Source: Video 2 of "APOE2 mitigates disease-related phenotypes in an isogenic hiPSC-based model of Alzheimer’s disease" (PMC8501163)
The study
The authors use human induced pluripotent stem cells carrying familial Alzheimer's disease mutations, in gene-edited pairs differing only in APOE genotype (APOE3/3 or APOE2/2). They differentiate them into mixed neural cultures and separate these by magnetic sorting on the surface marker CD44 into CD44-positive (astrocyte) and CD44-negative (neuron) populations.

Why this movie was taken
It is part of the functional check of the sorted populations. Cells are from the APP V717I, APOE2/2 line and are unstimulated. Green is the calcium dye Fluo-4-AM, brighter when calcium rises (0.5 µM for astrocytes, 1 µM for neurons). The two populations are shown one after the other, not side by side: the first frame is labelled ASTROCYTE, the last NEURON. Fluorescence microscopy, 20x objective, 80 ms exposure, one frame per second for 300 s per recording. The printed clock (min:s) reads 00:00 in the first frame and 04:59 in the last; it presumably restarts for the second recording. No scale bar.

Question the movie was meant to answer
What spontaneous calcium activity, if any, does each sorted population show, and do the two differ?

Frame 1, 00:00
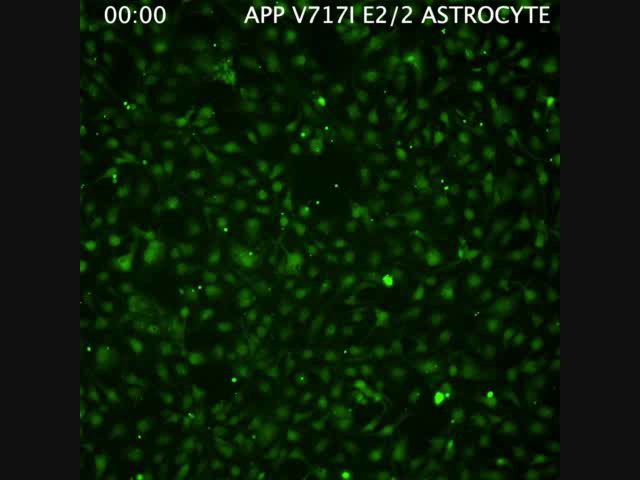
These CD44-sorted astrocytes form a dense, nearly continuous sheet, in which most cells seem to hold calcium near rest: Fluo-4 gives a dim, fairly even glow in hundreds of rounded to spindle-shaped cell bodies, with only a few processes visible. They carry the APP V717I mutation on an APOE2/2 background.

Astrocytes are not expected to fire action potentials. In other preparations their calcium signals arise largely when IP3 receptors release calcium from the endoplasmic reticulum, with entry across the plasma membrane contributing; pumps then restore rest over seconds to tens of seconds. Gap junctions and released ATP can carry such signals to neighbours. Neurons instead admit calcium through voltage-gated channels and glutamate receptors during firing, so their transients usually rise abruptly and may synchronise through synapses. With no stimulus added, the recordings test which patterns each population generates by itself; one frame per second can follow astrocyte waves but not individual spikes.

A few compact, very bright cells could be in a calcium rise, but could equally be stressed or dying cells with sustained high calcium, or heavily dye-loaded ones; the tiny bright specks are probably debris. Because Fluo-4 brightness also depends on loading and cell thickness, only change over time will identify activity.

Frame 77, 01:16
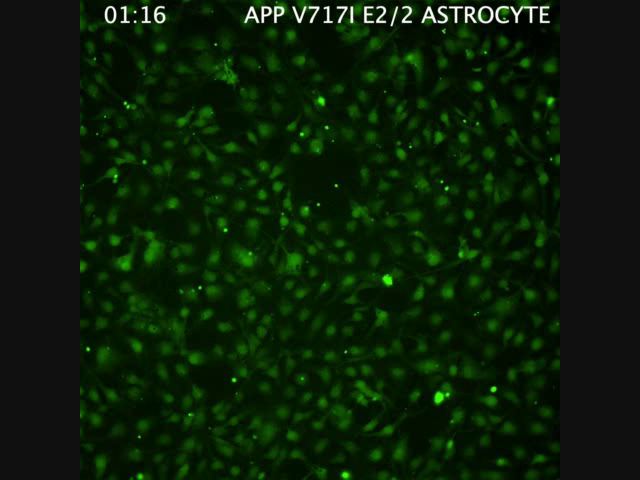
Nearly all the astrocytes stay at rest for this first minute and more. Each cell body keeps much the same Fluo-4 level, and no wave spreads through the sheet, so the cells are not firing together or visibly passing signals on, despite their close packing.

Two brief events stand out. A slender cell near the bright pair in the lower part of the culture is still dim at 00:48, bright at 00:52 and nearly recovered by 01:04. Its long thin processes, leaving from both ends, light up within the same two seconds as the body. Near-simultaneous calcium along such thin processes fits electrical spread and entry through voltage-gated channels, so this may be a residual or immature neuron that escaped sorting, though rapid store release in an astrocyte is not excluded. Its neighbours did not respond. At 00:56 a thin process beside a patch of broad, faint cells flashes and is dim again by 01:00 while the bodies around it hold steady. In other preparations much astrocyte calcium signalling is confined to fine processes like this (PMC8216559), but I cannot tell whose process it is.

The compact bright cells noted earlier stay bright throughout, so they are probably stressed, dying or heavily loaded rather than oscillating. One of them shifts position without dimming, suggesting it is loosely attached.

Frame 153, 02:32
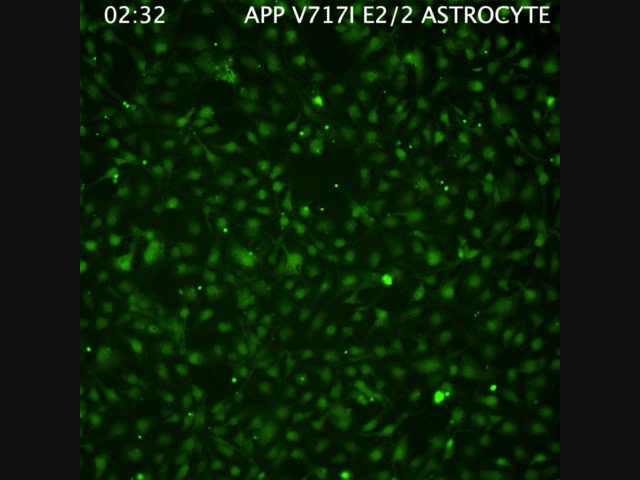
The sheet remains quiet, but the slender cell fires again. It holds its dim level through 02:20, jumps by about half within two seconds to 02:22 with both thin processes bright, and is still clearing at 02:32. This comes 90 s after its first event, so the cell is recurrently active. The abrupt rise and slower fall repeat the first pulse closely, as expected if a brief burst of entry or release is followed by pumping and buffering. Adjacent bodies hold their level, so again nothing visibly passes to them. A very small or brief rise elsewhere could have been missed.

The steadiness of the other cells probably means that, without added transmitter or ATP, too little IP3 is made to trigger large store release, while pumps balance the resting leak. Retained dye suggests most membranes are intact, so the silence is unlikely to reflect widespread death. It doesn't show that the cells cannot respond, because nothing here has challenged them.

The compact bright cells also stay bright, now for two and a half minutes, which further weakens the idea that they are in ordinary transients.

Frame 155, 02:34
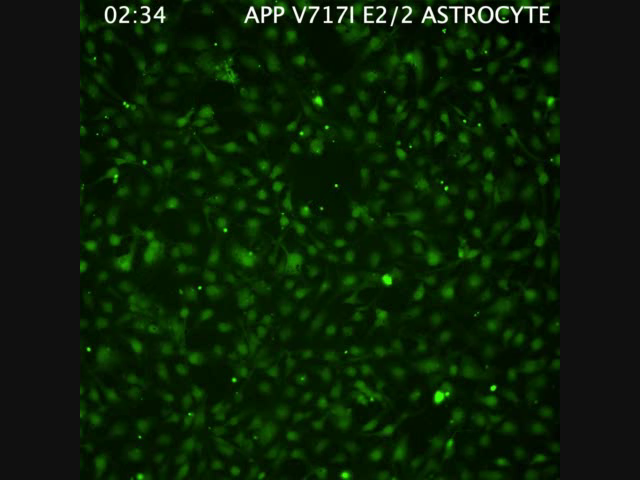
The astrocytes stay at rest across these two seconds: cell bodies and the few visible processes keep the same Fluo-4 level, and the compact bright cells neither brighten nor fade. Only the slender cell is still drifting down, clearing the last of its 02:22 pulse about 12 s after the peak.

So short an interval adds little about slow astrocyte signalling, since a store-release transient can take several seconds to build and longer to clear. It does argue against an abrupt, shared calcium rise at this moment, of the kind a synchronously firing network would produce, because that should appear between frames only a second or two apart. The rest of the sheet still looks like cells balancing leak against pumping, with no detectable release passing between them. Whether this quiet is particular to the CD44-positive population can only be judged once the neurons are shown.

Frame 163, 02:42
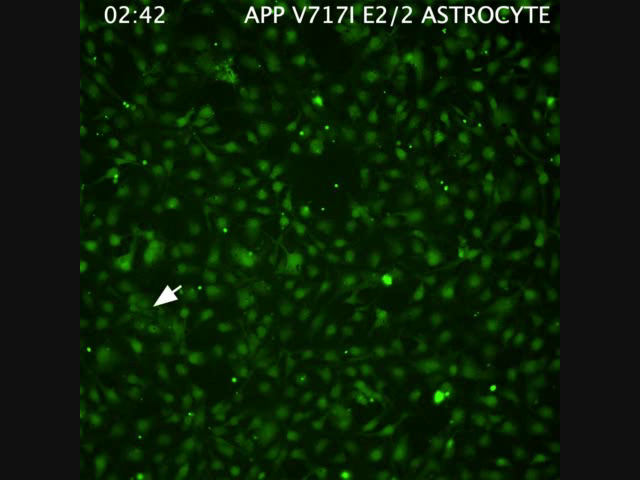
The slender cell finishes clearing its 02:22 pulse by about 02:36, and the other astrocytes hold calcium at rest through these eight seconds: none of their bodies clearly brightens or fades, and nothing spreads between neighbours. The authors' arrow now singles out a patch of broad, thinly spread cells whose Fluo-4 glow is faint and diffuse, unlike the compact bodies around them. These cells have not visibly changed by 02:42, so the arrow probably flags a calcium event that is about to begin, or one too weak to see here.

Such flat cells resemble well-spread astrocytes, though shape alone doesn't establish identity. Their thinness puts little dye in the light path, so a modest store release would add only a small signal. That is a reason to treat the earlier silence as "no large transients" rather than no activity at all. If these cells do rise, the useful tests are whether calcium climbs over several seconds, as in IP3-driven release, and whether adjoining cells follow.

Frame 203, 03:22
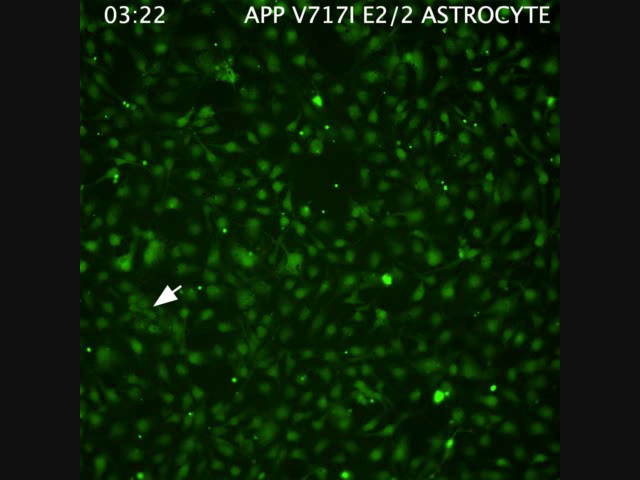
The flat astrocyte at the arrow releases calcium: an elongated stretch of it just below the arrow tip holds steady through 03:18, stirs at 03:20 and is brighter by about three quarters at 03:22. This is probably the event the authors marked. Rising within two to four seconds, it is faster than a slow IP3-driven climb, but still fits abrupt opening of clustered IP3 receptors, or calcium entry, in one cell. The adjoining flat cells do not follow, so no wave starts from it.

The slender cell pulses for the third time in the same seconds, dim at 03:18 and with its body and thin, bent process bright by 03:20 to 03:22. It lies far from the arrowed cell and no cells between them respond, so the shared timing is probably chance rather than a signal passing through the sheet. Gaps of 90 and 60 s between its pulses give no fixed rhythm. The rest of the sheet remains quiet, leaving spontaneous activity sparse and confined to single cells.

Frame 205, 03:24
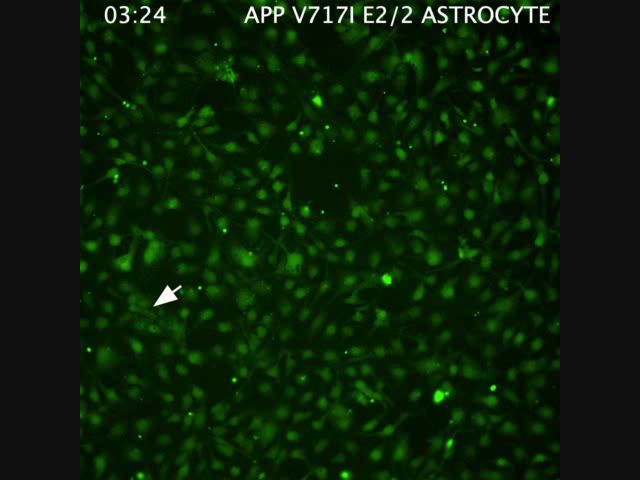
Both active cells are already clearing their calcium. The flat astrocyte at the arrow loses roughly half of its rise between 03:22 and 03:24, while the slender cell's body has dimmed less and its bent process has faded noticeably; the neighbouring cells and the compact bright pair hold steady. Each rise took only two to four seconds.

Calcium falling that soon suggests short pulses of entry or release, followed by prompt pumping and buffering. The flat cell and the thin process probably lose signal quickly because they have a lot of membrane for their volume, whereas the slender cell's rounder body has more cytoplasm to clear. The slender cell's repeated, fast pulses along thin processes keep a residual or immature neuron plausible, but the arrowed cell shows that a flat, astrocyte-like cell here can rise just as abruptly, so speed alone doesn't identify either.

The rest of the sheet stays at rest, so both pulses begin to end without visibly recruiting other cells.

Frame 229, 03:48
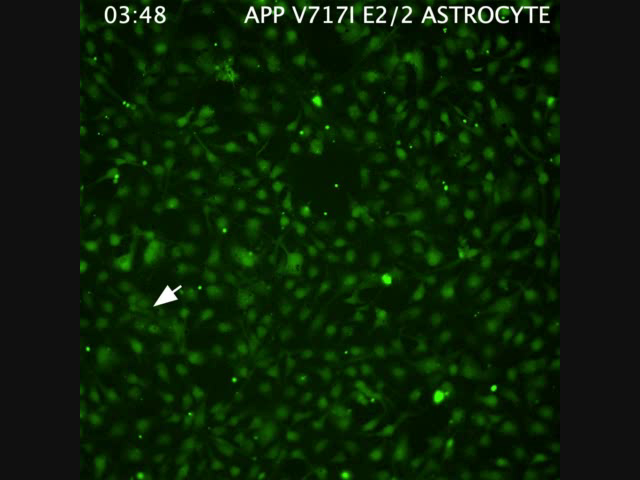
Both active cells return to rest. The slender cell's body decays steadily, still holding about a third of its rise at 03:32, and reaches its dim level by 03:36, with no second rise by 03:48. The arrowed flat astrocyte keeps a small residual signal to about 03:34 and is also back at rest by 03:36. Each event therefore fits within about 18 s, from after 03:18.

A fast rise and a fall over some 14 s is probably the balance of brief entry or release against pumps in the plasma membrane and endoplasmic reticulum, while calcium binding to Fluo-4 itself can slow the visible decay. Such a recovery fits either a brief firing burst or an astrocyte store release, so it doesn't settle the slender cell's identity.

The surrounding astrocytes stay quiet. No delayed response follows next to either cell, so there is no sign that the pulses spread through gap junctions or released ATP.

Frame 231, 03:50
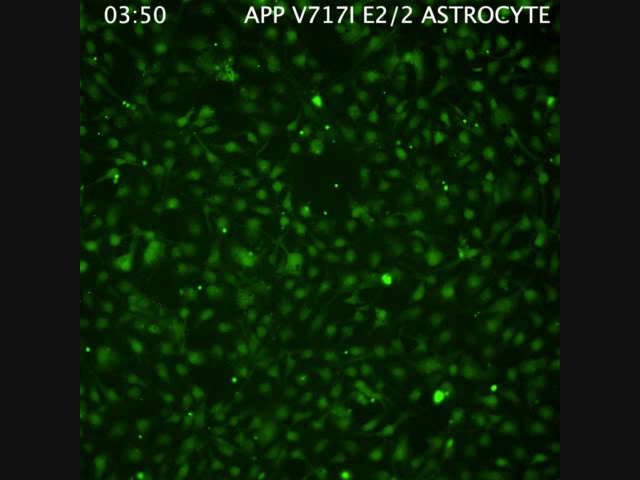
The astrocytes stay at rest over these two seconds. No cell body clearly gains or loses Fluo-4 signal, the slender cell remains dim after its third pulse, and no delayed response appears around it.

The authors' arrow is now gone, and the flat, thinly spread cells it marked look the same at 03:50 as at 03:48. The marked period contained one clear event in them, the abrupt rise at 03:22 that cleared by 03:36, and nothing has repeated since. The cell therefore behaved as a single-cell transient: large enough to see in a thin cell, but without spreading to its neighbours. In astrocytes elsewhere, signals in fine processes are far more frequent than whole-body rises (PMC8216559), and widefield imaging of a dense sheet would probably blur most of them into the background. The quiet between these events thus means no large transients, not complete silence.

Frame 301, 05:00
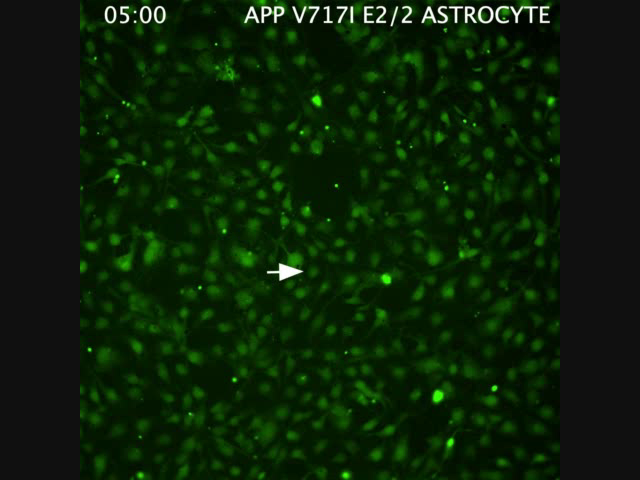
Three cells are active in this last stretch. The slender cell below the bright pair pulses at about 03:56, again at 04:06 before the first has fully cleared, and once more by 04:58, when its body and thin, bent process are bright to the end at 05:00. With the events at 00:52, 02:22 and 03:22 that makes six pulses, from 10 to 90 s apart, so the cell is persistently active without a fixed rhythm. Paired pulses 10 s apart leave little time for emptied stores to refill, which slightly favours bursts of firing in a residual or immature neuron; its identity stays open and its neighbours again remain at rest.

The authors' arrows now single out two other cells, and both respond. A small cell at the first arrow is dim at 04:32, much brighter from 04:36 to 04:40, and back at rest by 04:48. A rounder cell at the second arrow, in the middle of the sheet, rises less and more slowly from about 04:36, peaks at 04:48 and is nearly recovered by 05:00. Rises that build or hold over several seconds and clear within about 25 s fit IP3-driven store release in single astrocytes.

Over five minutes these unstimulated astrocytes show no wave or shared rise, so activity stays local.

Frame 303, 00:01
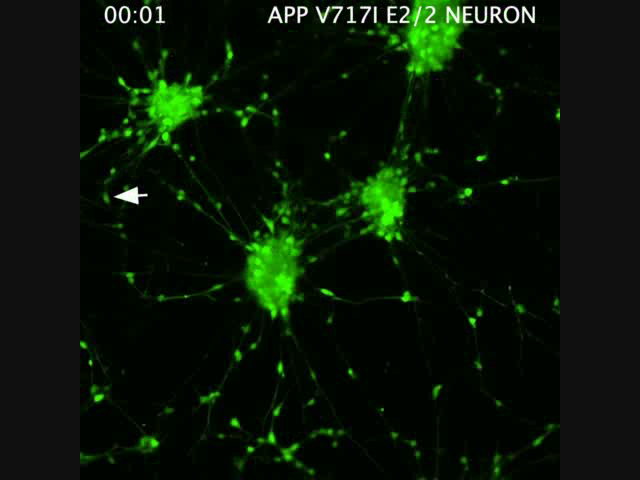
The recording now switches to the CD44-negative neurons, which have organised themselves very differently from the astrocyte sheet. Their cell bodies gather into four dense clusters, joined by thin, straight neurite bundles, with small single cells strung along the neurites between them. Cultured neurons often arrange themselves this way: bodies adhere to each other more strongly than to the substrate, and tension in the neurites probably draws them together. The bundles offer routes for synaptic signalling between clusters, though this frame cannot show that synapses work.

The stronger Fluo-4 signal is not evidence of higher calcium or of firing. These cells received twice the dye concentration, and the clusters stack many bodies in the light path. Activity has to be judged from change over time, beginning with the small cell on a neurite at the arrow. If the network fires together, many cells should brighten within a frame or two; isolated firing would light single bodies.

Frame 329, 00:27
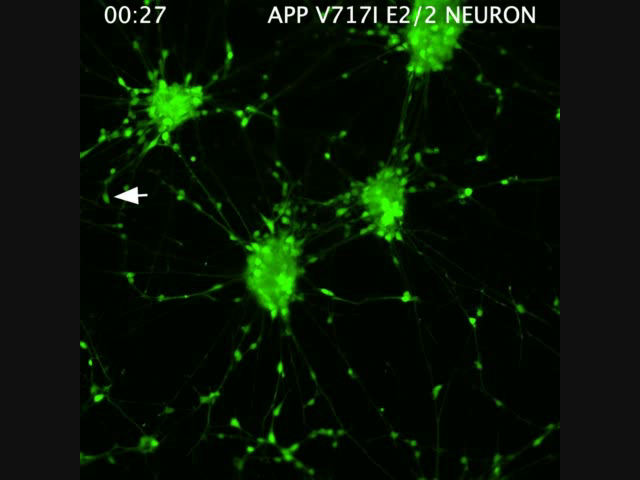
The neuron at the arrow generates its own repeated calcium pulses while most of the network stays at rest. Its small body peaks at 00:03, falls back by 00:15, nearly doubles in brightness at 00:19 and is mostly recovered by 00:27, with the neurite just above it brightening too. The neighbouring bodies hold steady, which argues against focus or illumination drift.

The two rises are 16 s apart, each abrupt and followed by a decay over roughly 10 s, the sawtooth expected when a brief burst of firing opens voltage-gated calcium channels and pumps and buffers then clear the load. Store release could contribute, and single spikes are not resolved. This resembles the pulses of the slender cell in the astrocyte sheet, but with a shorter usual gap.

The four clusters don't brighten together, so there is no sign of synchronous firing, though overlapping bodies could hide single-cell activity. A thin neurite running from the right-hand central cluster toward the lower right also brightens slightly around 00:15, not in time with the arrowed neuron, so it probably belongs to another cell.

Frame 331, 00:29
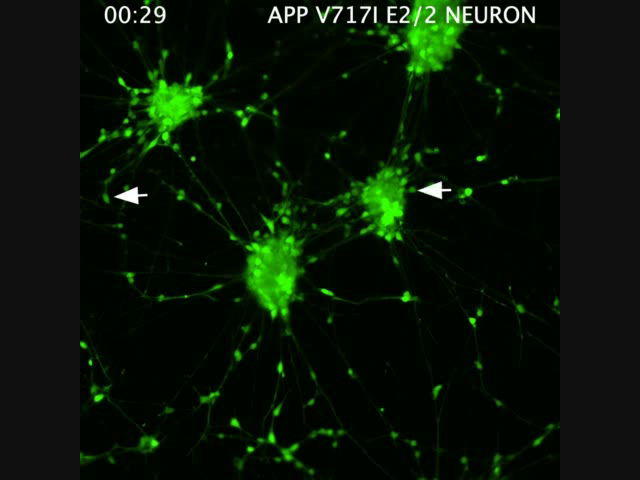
The neurons show no clear calcium change over these two seconds. The four clusters, the bodies strung along the neurites and the first arrowed neuron keep nearly the same Fluo-4 level, so no abrupt network-wide burst happens here, although two seconds is too short to judge slower or occasional activity.

The authors' second arrow now marks a small, rounded cell at the edge of the right-hand central cluster. That cell is dim and has not visibly brightened since 00:27, so the arrow is probably a pointer to activity still to come, as in the astrocyte recording, where each arrowed cell was at rest before it rose. Sitting just outside the pile, this cell can be read singly, whereas a similar pulse deeper in the cluster would be diluted by its neighbours' dye. If it later pulses, its timing against the first neuron will help show whether the two fire independently or share synaptic drive.

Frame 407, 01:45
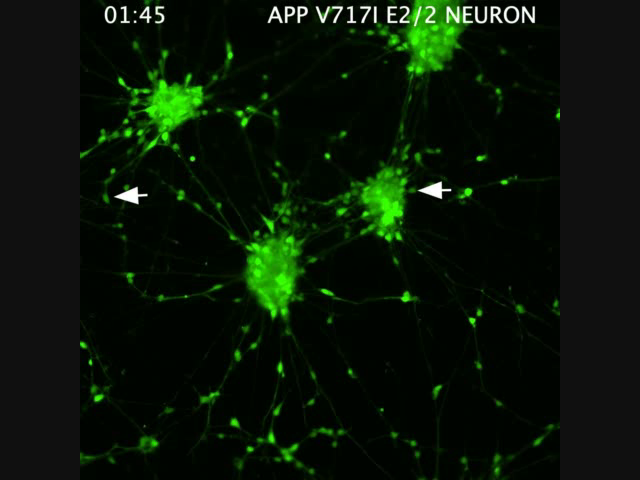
The first arrowed neuron keeps pulsing on its own. Its body roughly doubles in brightness at 00:39, 01:05 and 01:33, each time decaying over 10 to 20 s, and the neurite above it rises in step. Gaps of 20 to 28 s since 00:19 suggest a loose intrinsic rhythm of firing bursts with calcium entry, though store release could contribute.

The second arrowed cell begins to act too, with small rises near 01:07 and 01:17 that don't keep time with the first. A long thin neurite that passes the right-hand central cluster and runs on to the lower right brightens along its length near 00:37, 01:01 and 01:27. Its separated stretches rise together within the two-second sampling, as expected if action potentials sweep along one axon and open calcium channels throughout it.

Slower changes occur beside these. A spindle-shaped cell at the edge of the upper-left cluster rises from 01:23 to about 01:35 and is still raised at 01:45, and a round cell just outside that cluster has drifted up since the start to a plateau. These favour prolonged depolarisation or sustained release. The four clusters never brighten together, so several cells are active but independently.

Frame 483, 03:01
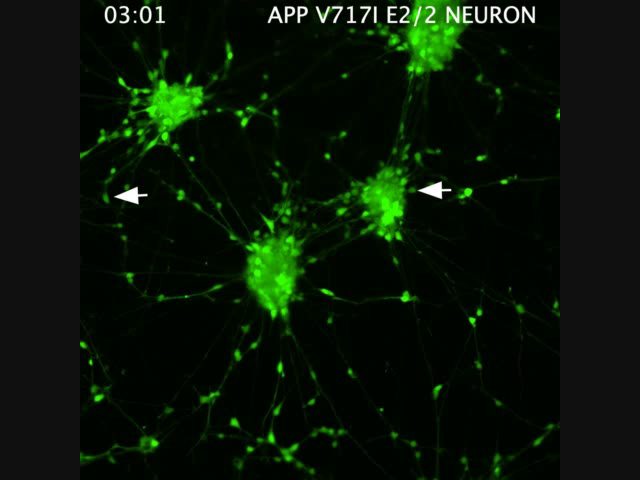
Several neurons are active, each on its own schedule. The first arrowed neuron fires off pulses at about 01:53, 02:25 and 02:53, the body and adjoining neurite rising together. The second arrowed cell jumps at 01:47, clears by about 02:00, then rises again by 02:11 and stays raised until about 02:45: a brief burst followed by roughly half a minute of repeated firing or depolarisation. Their timing doesn't match, so no shared synaptic drive is evident. The long neurite passing the right-hand central cluster keeps its own beat, near 01:49, 02:13 and 02:41, about every 26 s. A body between the two central clusters rises abruptly around 02:40 to 02:49 and clears much more slowly.

The short thin process below the first neuron is a growth-cone-like tip that slowly withdraws along its shaft. It brightens around 02:23 and fades over some 40 s, too slow for one burst. Slow calcium waves in axonal growth cones elsewhere go with pausing (PMC4061854).

The cell at the edge of the upper-left cluster dips almost to rest near 02:00 and recovers its raised level by about 02:25, so it is two episodes rather than one plateau. The round cell outside that cluster clears its slow rise by about 02:50. The clusters still do not brighten together.

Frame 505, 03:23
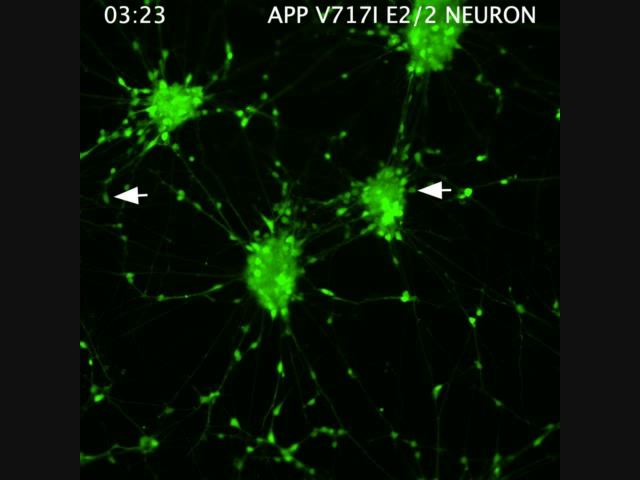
The first arrowed neuron fires again in these 22 s. It is low by 03:09, jumps by about half at 03:13 and has cleared by 03:23. This pulse comes 20 s after the last one and is smaller, perhaps because fewer spikes or partly inactivated channels admit less calcium, though the two-second sampling may also miss its peak.

Other cells act separately. A body on the neurite below this neuron rises from 03:01 to 03:05 and decays through 03:23, out of step with it even though they lie close. The long neurite passing the right-hand central cluster brightens near 03:07, continuing its beat, and a body on the bundle between the right-hand central and top clusters lights up at 03:21 to 03:23. The second arrowed cell stays dim. Neighbours that pulse at different times suggest intrinsic excitability, or sparse local input, rather than a common network drive.

The dense clusters and the bundles as a whole still show no shared burst. Single spikes could pass undetected, so calcium sets only a lower limit on the electrical activity here.

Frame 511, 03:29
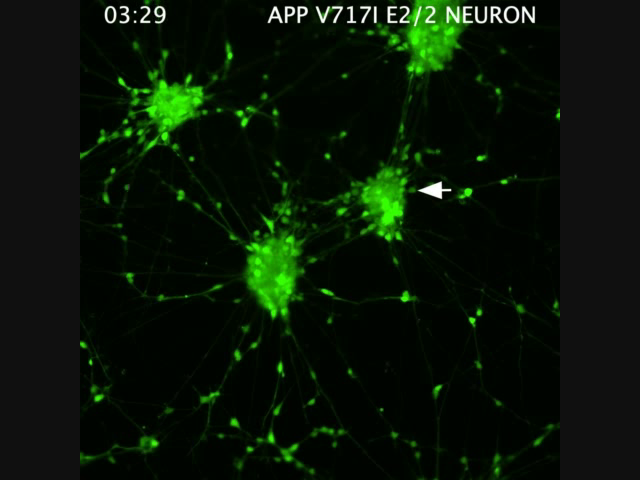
The first arrowed neuron begins another pulse just as the authors' arrow disappears. Its small body has stayed at its low level through 03:27 and is about half as bright again at 03:29, a rise within two seconds, much as in its pulse 16 s earlier. The likely source is again a brief firing burst that opens voltage-gated calcium channels. The arrow's removal falls in the same frame and may sharpen nearby detail, but the rise matches the size and abruptness of the previous pulse, so a real event is the better reading.

The network as a whole remains quiet over these six seconds: the four clusters hold their Fluo-4 level and the second arrowed cell stays dim. The body on the bundle toward the top cluster is slowly clearing the rise it began near 03:21.

The arrow's removal is therefore no sign that the cell has fallen silent. With pulses spaced from 16 to 32 s since the start, it behaves like a loosely rhythmic, intrinsically active neuron rather than a strict pacemaker.

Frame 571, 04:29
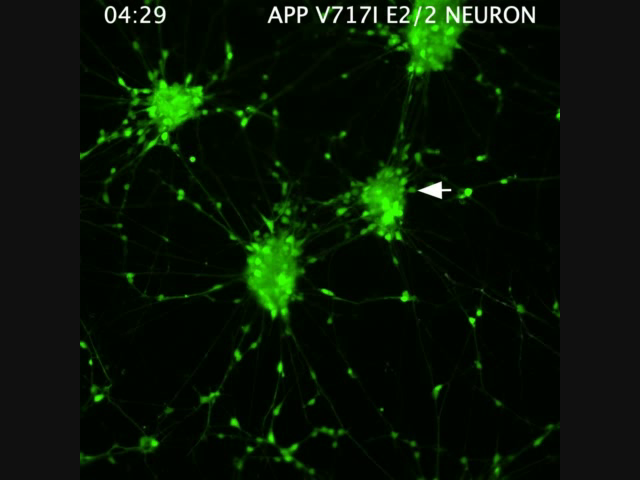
A small, round neuron just outside the upper-left cluster, beside the neurite bundle running toward the lower central cluster, builds up calcium slowly. It is dim through about 03:55, rises from 04:01, is strongly raised by 04:13 and stays high at 04:29. A climb over tens of seconds doesn't fit a single firing burst; it probably reflects prolonged depolarisation or sustained store release with entry. The same cell already made one such slow rise in the first two minutes and recovered by about 02:50, so this looks like a second reversible episode rather than failing clearance. Slow, long-lasting transients that do not need sodium spikes are known in striatal neurons (PMC3893197).

The first arrowed neuron, no longer marked, still pulses, near 03:51 and 04:07. The long neurite passing the right-hand central cluster brightens about every 26 to 30 s, near 03:35, 04:01 and at the end. The second arrowed cell shows at most small, brief rises, near 03:53 and 04:19. The spindle-shaped cell at the cluster's edge finally lets its calcium fall, from about 04:10.

The growth-cone-like tip left of the lower central cluster brightens again from about 04:10, further withdrawn than before. The clusters show no shared rise, so these events remain local.

